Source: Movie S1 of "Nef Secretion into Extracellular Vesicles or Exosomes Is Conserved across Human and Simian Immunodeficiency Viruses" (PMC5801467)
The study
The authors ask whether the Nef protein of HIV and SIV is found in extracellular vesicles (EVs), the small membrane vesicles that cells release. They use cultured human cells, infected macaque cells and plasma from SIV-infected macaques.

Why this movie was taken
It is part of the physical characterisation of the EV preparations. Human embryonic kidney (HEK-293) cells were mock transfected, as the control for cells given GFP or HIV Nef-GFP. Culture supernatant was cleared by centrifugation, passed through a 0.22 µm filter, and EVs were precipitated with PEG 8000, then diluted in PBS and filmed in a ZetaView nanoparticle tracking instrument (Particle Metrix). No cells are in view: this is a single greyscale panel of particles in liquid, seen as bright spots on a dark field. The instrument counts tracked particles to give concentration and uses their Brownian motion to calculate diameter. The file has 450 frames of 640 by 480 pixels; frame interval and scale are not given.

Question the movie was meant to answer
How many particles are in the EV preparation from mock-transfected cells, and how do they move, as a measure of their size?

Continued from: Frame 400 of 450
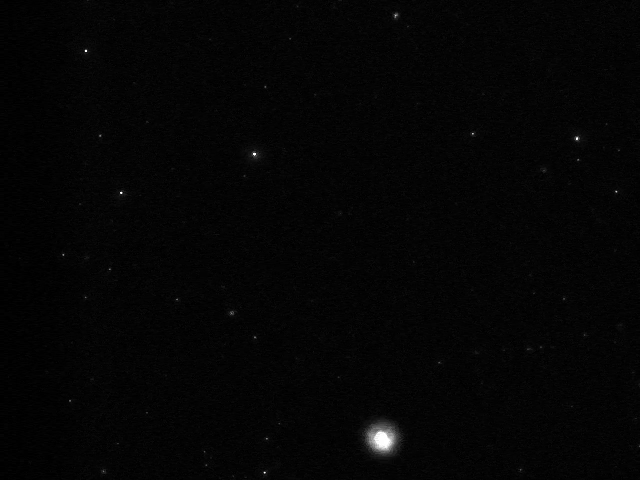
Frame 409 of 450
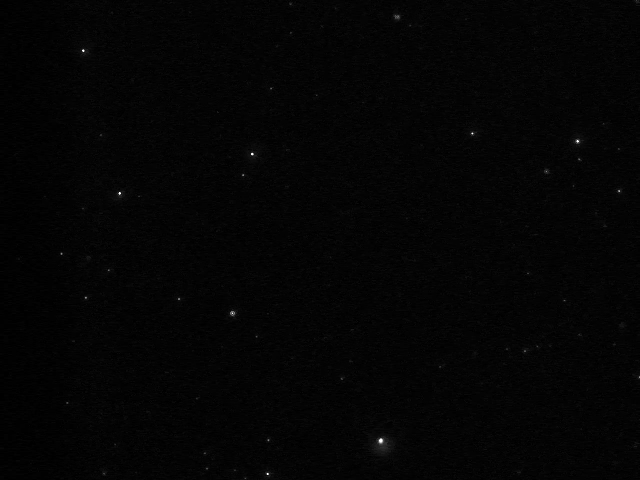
The vesicles and co-precipitated particles continue to diffuse independently, and one of the larger ones is probably returning to focus. The blurred particle left of centre, described earlier as lingering just out of focus, is a faint smudge at frame 400 but a compact core within a bright ring by 407 to 409, almost in place. Its smaller neighbour toward the lower edge fades meanwhile, and the particle at the top edge, briefly sharp at 401, becomes a blurred spot from 405. Such opposite changes fit separate movements through depth. The small particle that has stayed beside the bright one above left of centre dims at 401 and is clear again by 405, still separate from it.

The large cluster stays in its glare at 401, falls to a small core at 402, brightens at 406 and 408 and weakens again by 409, consistent with continued tumbling.

Several left-hand particles step left, while others step right or slightly toward the lower edge; nine frames are too few to show the slow drift, and no particles visibly join.

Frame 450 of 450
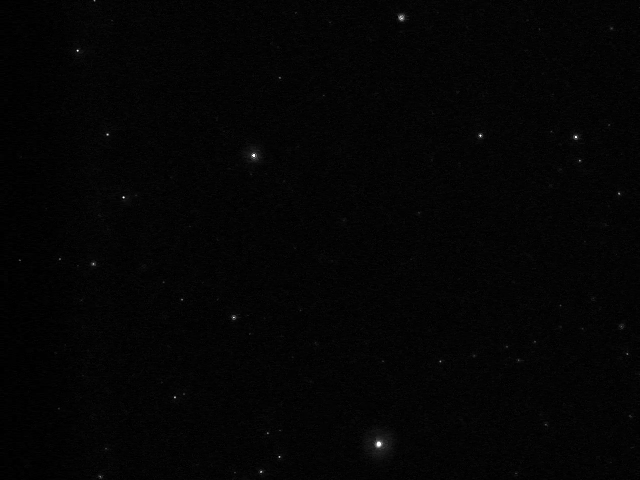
The vesicles and co-precipitated particles end the movie as they began: sparse, separate and diffusing, with no visible growth into larger assemblies. On the lower left, two small particles come closer between frames 416 and 429. One fades almost from view at 443 to 446, but two are again visible from 448, so the gap looks like loss of focus rather than joining, and closeness again does not mean sticking.

Exchange through depth continues. The ringed particle left of centre has a more compact core by 423 and largely keeps it, despite dimming from about 427 to 433, so it probably did move nearer focus. The blurred particle at the top edge strengthens from 436, while a blurred one at the upper right is lost.

The large cluster glares at 428, 429 and 443 with a small core between, consistent with tumbling. Particles high in the view shift rightward and those low down leftward, while the move toward the lower edge is slight here; the slow, sheared flow therefore lasts to the end. Counts from this layer include non-vesicle scatterers, and tracks crossing the joins should not be used for sizing.

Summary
HEK-293 cells release exosomes from multivesicular bodies and microvesicles from the plasma membrane. Here, vesicles and any co-precipitated particles from mock-transfected cells move passively in buffer. From frame 1 to 450 they stay sparse and separate, with no confirmed joining or breakup; close pairs near frames 227 and 416–450 remain separate. Diffusion through depth probably explains many appearances and fadings, such as the ringed particle sharpening at 400–423. One intense particle, probably an irregular cluster, flares and collapses from one frame to the next (100–103, 110–114, 297–298) with little short-term displacement, which fits tumbling. Slower changes in its average scatter, such as the dim stretch at 301–360, may add movement in depth.

The movie is joined from five 90-frame segments, with breaks at 90–91, 180–181, 270–271 and 360–361. Each break changes the pattern about as much as 20–30 ordinary frames. The long-lived particles persist, so the same place was filmed each time. Within every segment particles take random, largely independent steps, but they also share a slow drift: on average about 1% of the field's height toward the lower edge per 90 frames, with particles high in the view carried right and those low down carried left.

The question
Partly. About 40–60 particles can be distinguished at a time, depending on the detection threshold, and their number hardly changes. Their spread grows almost in proportion to time within segments, as Brownian motion requires. Faint particles diffuse roughly two to three times faster than bright ones, and the intense particle is among the slowest, about a quarter as fast as the faintest, so it is probably several times wider. The movie cannot give a concentration without the observed volume, detection limit and dilution, nor a diameter without frame interval, scale, temperature and viscosity. Drift and tracks linked across joins would overestimate diffusion and make sizes too small. Scatter does not identify vesicles, so the count may include protein aggregates or lipoproteins. No GFP or Nef-GFP sample is shown in this movie.

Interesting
1. The intense particle flickers independently of its neighbours, and its brightness is only weakly related from one frame to the next. It may be a vesicle or protein cluster formed by PEG after filtration. Tumbling is likely; its composition is unknown. Cryo-EM, detergent or protease treatment, and comparison with EVs purified without PEG could test this.

2. The liquid seems to flow slowly and unevenly. A camera or stage shift could explain the common move toward the lower edge, but not opposite sideways motion at top and bottom, and the large cluster does not descend furthest, which argues against settling. Confidence is good that the drift is real and low about its cause. In another tracking instrument laser heating drove convection that shifted sizes smaller (PMC8478152). Calibrated beads, temperature equilibration, a shuttered laser and drift-corrected tracking could test it.

3. Close particles do not visibly stick, suggesting that the preparation is stable after dilution in PBS. Confidence is low: apparent neighbours may lie at different depths, encounters are few, and the duration is unknown. Repeated sizing over hours, at several concentrations and residual PEG levels, would test stability.

